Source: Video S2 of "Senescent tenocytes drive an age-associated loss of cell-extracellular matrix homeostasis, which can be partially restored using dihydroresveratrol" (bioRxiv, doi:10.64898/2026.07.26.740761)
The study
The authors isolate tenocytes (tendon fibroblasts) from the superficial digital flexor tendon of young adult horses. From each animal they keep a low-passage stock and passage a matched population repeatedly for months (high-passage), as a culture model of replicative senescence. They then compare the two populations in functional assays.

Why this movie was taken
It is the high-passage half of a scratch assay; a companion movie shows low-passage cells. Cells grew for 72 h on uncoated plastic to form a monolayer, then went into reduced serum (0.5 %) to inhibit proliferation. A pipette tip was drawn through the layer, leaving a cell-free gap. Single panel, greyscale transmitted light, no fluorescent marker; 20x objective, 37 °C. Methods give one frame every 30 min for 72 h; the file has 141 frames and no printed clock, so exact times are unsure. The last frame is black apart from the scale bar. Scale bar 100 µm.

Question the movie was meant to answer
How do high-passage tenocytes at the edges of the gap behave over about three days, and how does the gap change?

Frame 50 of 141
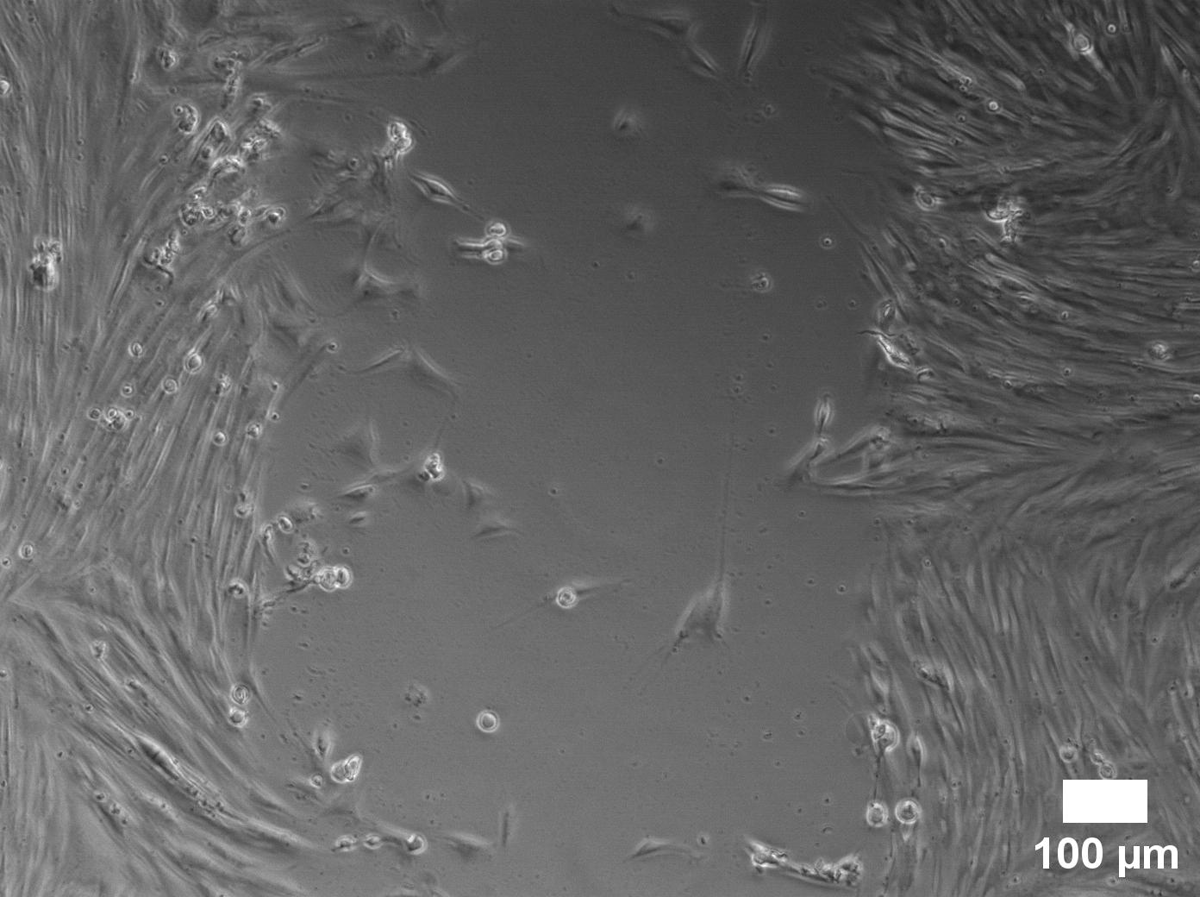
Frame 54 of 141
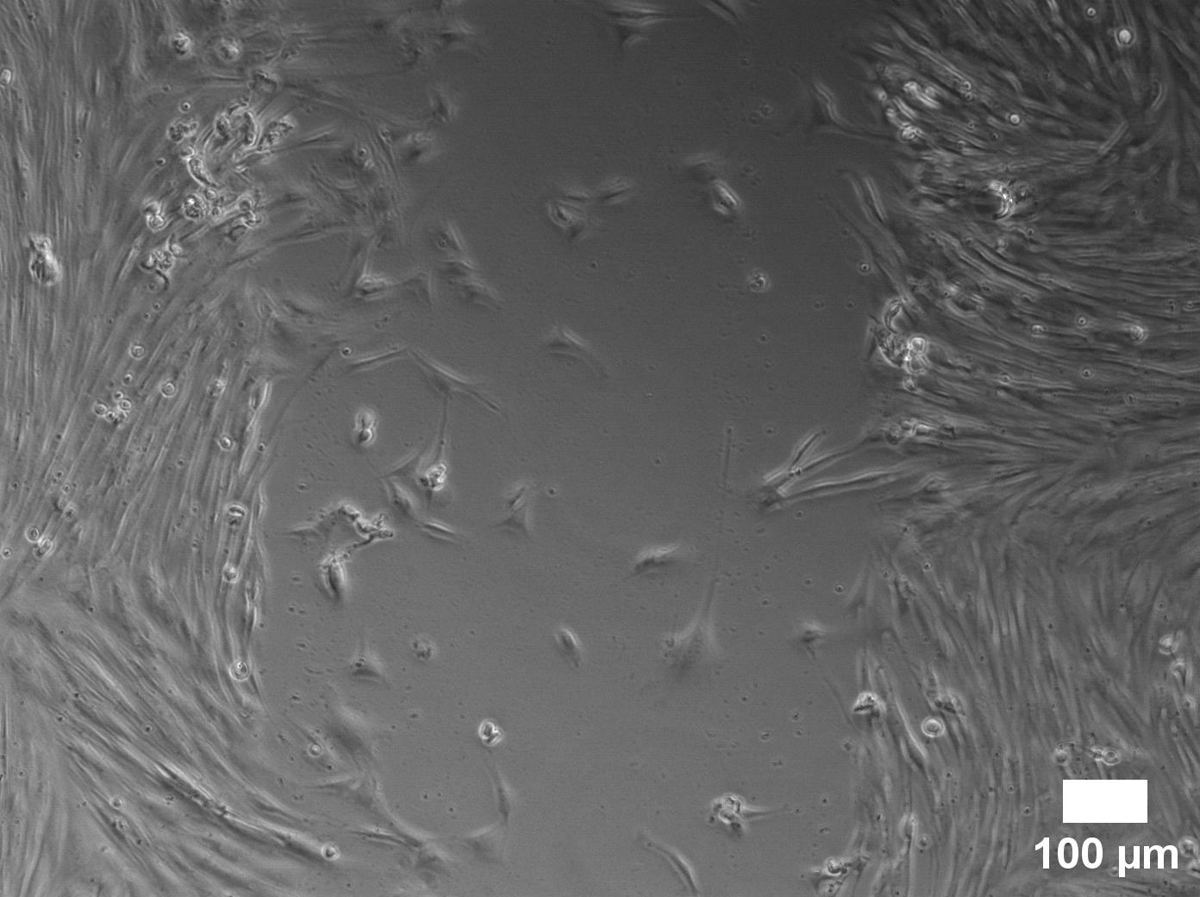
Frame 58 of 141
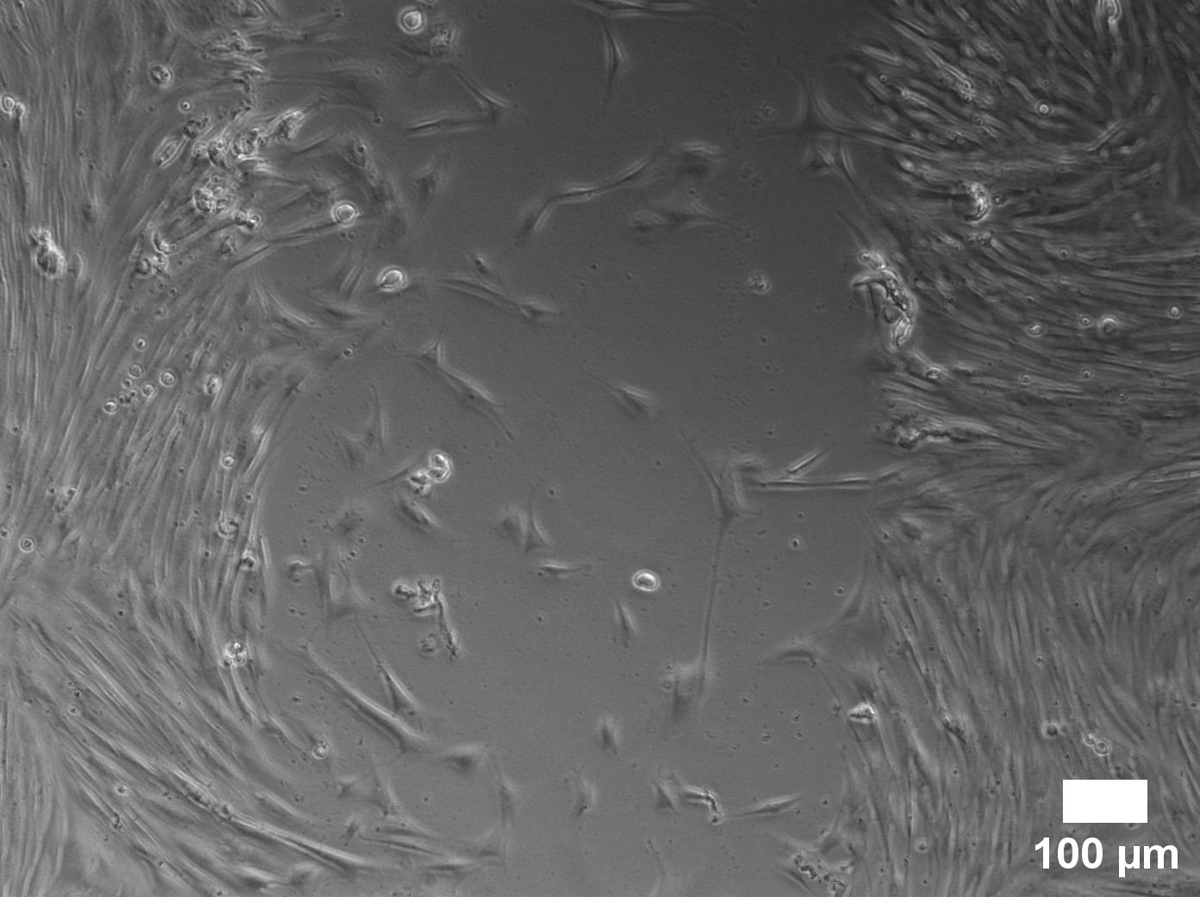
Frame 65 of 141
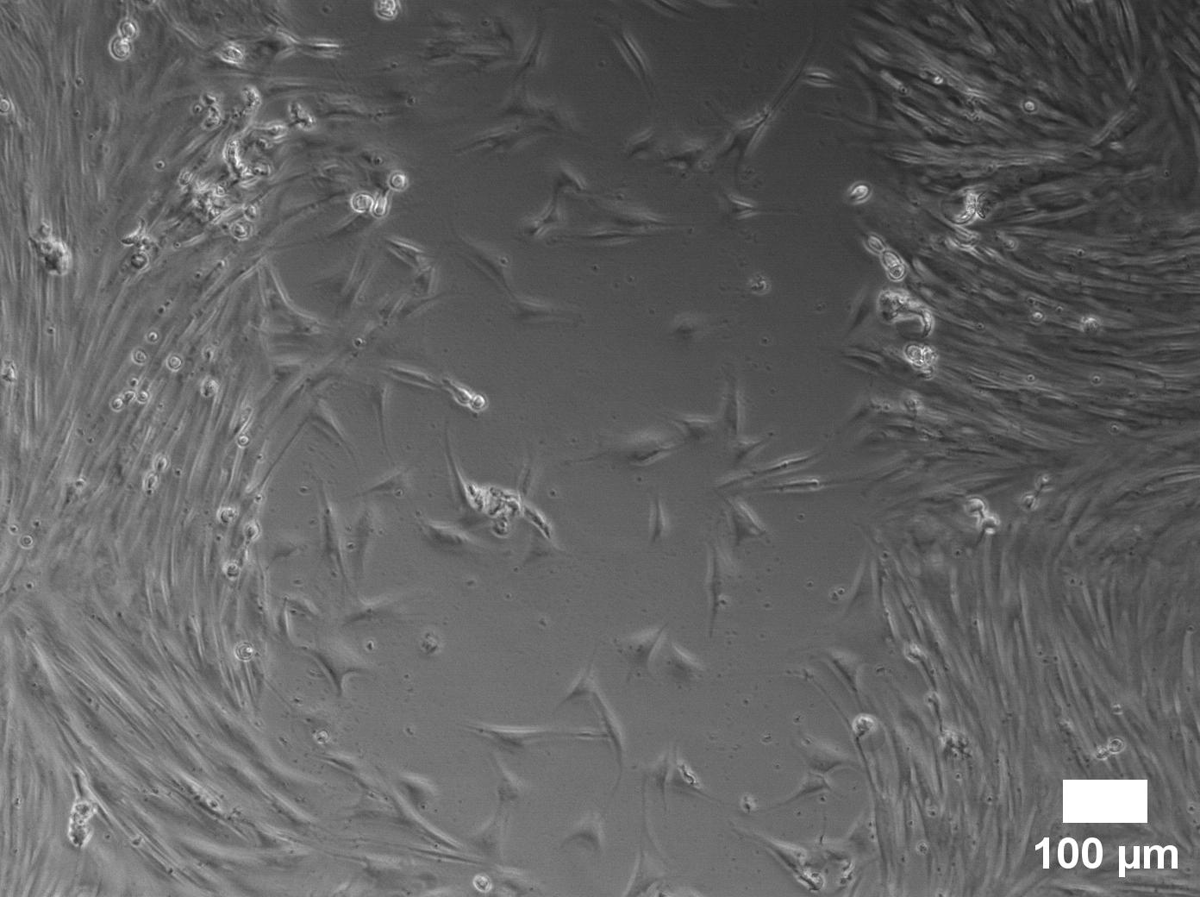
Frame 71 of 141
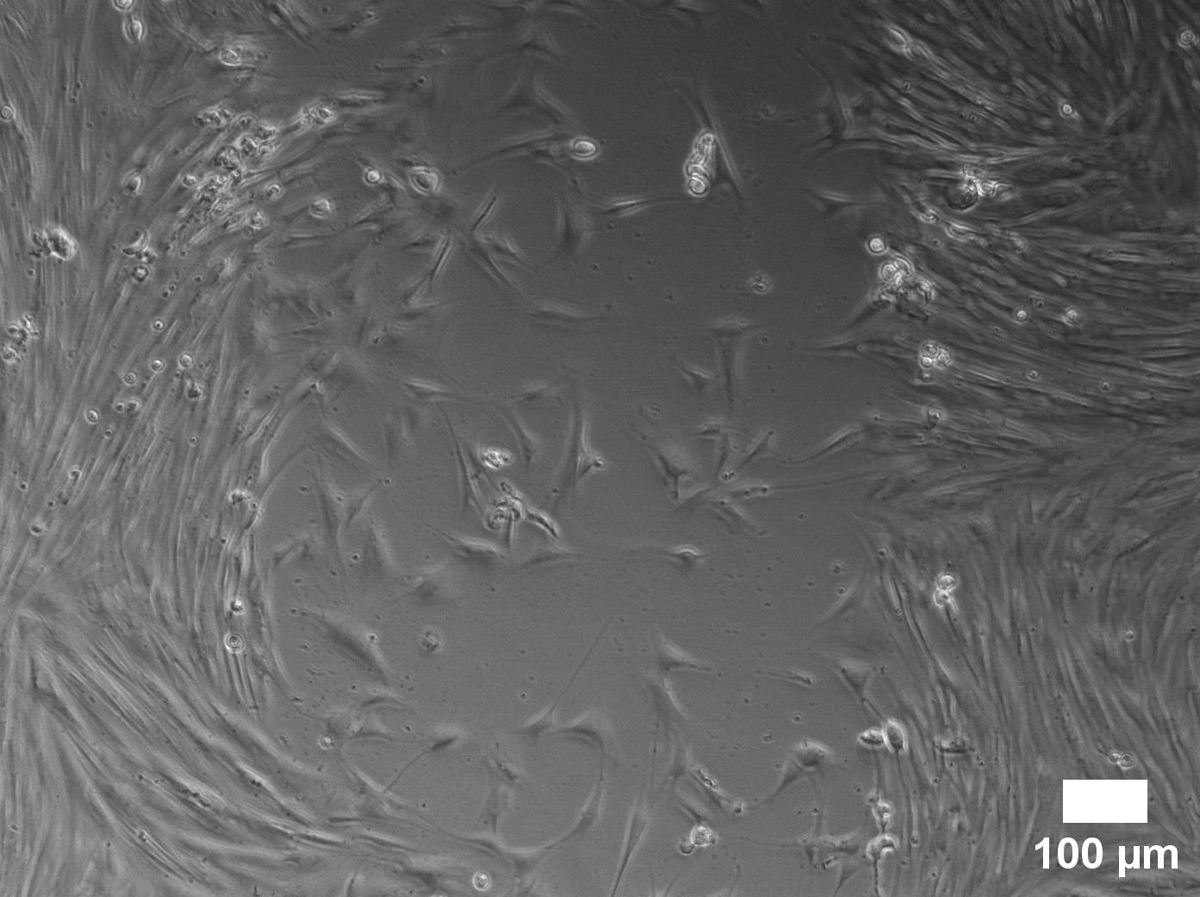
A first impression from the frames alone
Cell rounding may come in a burst near 24 h, with a possible second cluster about one day later. Seen: between frames 45 and 49-50 many separate cells become round or two-lobed almost together, at both margins and in mid-gap, after a first day with few such events. Mid-gap rounded cells are again clustered around frames 97-101. Known: quiescent fibroblasts released from contact or stimulated typically need most of a day to reach mitosis. Inference: wounding may have triggered semi-synchronous cell-cycle re-entry in a competent fraction of a population meant to model senescence, with their progeny possibly dividing a cycle later. Rounding is also frequent around frames 69-73, so the second wave is weak. A medium or temperature disturbance could also round cells together.

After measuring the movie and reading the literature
High-passage tendon cells divide after a scratch
In low serum meant to stop division, high-passage horse tendon cells in one filmed well still divided in a single broad wave that began about 20 hours after a scratch, was highest near 30-36 hours and then faded, with no second wave a day later and no proof that the scratch itself was the trigger.

The first reader proposed a burst of rounding near 24 h and perhaps another a day later, triggered by wounding. The key tests for the trigger came out weak or cannot be run: edge and deep layer do not differ significantly, the gap rise per covered area is not significant, and there is no unwounded field.

What is seen is division. Flat cells round up, split and respread, mostly within one to three frames. Of 413 candidate strips, 110 were scored as divisions both in time order and blind; the blind list has 122 separate events. Of these, 64 fall in frames 39-72 and 15 in frames 12-38. A rate change at frames 39-41 survives a permutation test in all lists (p=0.0005). Frames 25 and 49 match the paper's 12 h and 24 h panels, so onset is near 20 h. The monolayer outside the gap rises on its own, 13 to 32 (p=0.004), then has no events in frames 107-136.

It is a broad wave, not a burst. Frames 45-50 do not stand out from frames 51-72 (p=0.63). The busiest frame, 68, has six events, within chance for a smooth ramp. The second wave fails: five events in frames 97-104 against 18 in the 32 flanking frames (p=0.80), and no 24 h periodicity.

Place is suggestive only. Edge events go from 2 to 13, gap from 4 to 32, deep layer from 11 to 19. Edge against deep gives p=0.17, and other band choices give 0.06 to 1.0. Gap against deep gives p=0.02-0.05, but the gap also gains cells. So release by the wound is my best guess at about 45 %, with a well-wide response to the medium change close behind.

The low-passage movie divides from the start and fades as the gap closes. The lull in the high-passage layer may reflect a more rested start rather than slower re-entry; one well each cannot tell.

Restart of DNA synthesis at a scratch within 24 h is known in 3T3, as are return to cycling in apparently senescent populations and division in reduced serum. What remains new is a frame-by-frame count in these cells.

The paper describes proliferation as inhibited, while its own 24 h panel shows the dividing cells. In the two filmed wells inhibition was incomplete, so closure there mixes migration and division. Whether this holds for the other replicates is untested.

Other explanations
1. Well-wide delayed response to the medium change or handling at time zero, not the wound (about 30 %). For: deep layer also rises, 11 to 19, not significant but not excluded; edge against deep p=0.17; 6 deep events share frame 68. Against: gap against deep p=0.02 blind (0.04, 0.05 in other lists), but gap cell number also grows.
2. More cells in the gap, or cycling cells migrating into it (about 20 %). For: per-area rise p=0.29. Against: the monolayer alone rises 13 to 32 (p=0.004) in a roughly fixed area; within it, movement towards the edge could still contribute.
3. Acute shock near 24 h rounding cells together (under 5 %). Against: rise spread over 30 frames, daughters form, no focus or brightness step.
4. Death or shedding scored as mitosis (under 5 % for the whole wave). Persistent rings and clumps were excluded.

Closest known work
Nearest, opened: PMC4671069: scratched confluent Swiss 3T3; at 24 h cells facing the wound take up BrdU and distant ones almost do not. Same: division restarts after a scratch. Differs: one time point, DNA synthesis, mouse line, and a clear edge-distant contrast that this movie does not establish. Left as new: only a frame-by-frame division count in high- and low-passage equine tenocytes, one well each.
PMC10374620 (opened): 28 % of non-cycling etoposide-released MCF10A resumed proliferation. Same: a reversible fraction in an apparently senescent population. Differs: DNA damage, epithelial, no wound.
PMC7529912 (opened): states fibroblasts can proliferate and migrate at reduced serum; 5 % or no serum, 20 h, area only.
PMC9103545 (opened): equine SDFT tenocytes by passage; no scratch or division timing in passages read.
PMC5567331 (not opened; abstract opening): exit from quiescence is noisy; fits a broad wave.

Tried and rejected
My first draft called the rise local and said gap division per area doubled beyond cell accumulation; both failed direct tests and are withdrawn. Automatic blob and track counts were too unspecific or flat and do not themselves show the wave cleanly; it rests on eye scoring, repeated blind. A second wave and a 24 h period were tested and rejected. Low-passage scoring was one blind pass with a stricter brightness cut (60 against 45), so absolute rates between movies are not compared. Not possible here: unwounded field, EdU or FUCCI, lineage, replicate wells, true cell counts. Eight literature searches found no mitosis time course in a tenocyte scratch assay; that is not proof of absence.

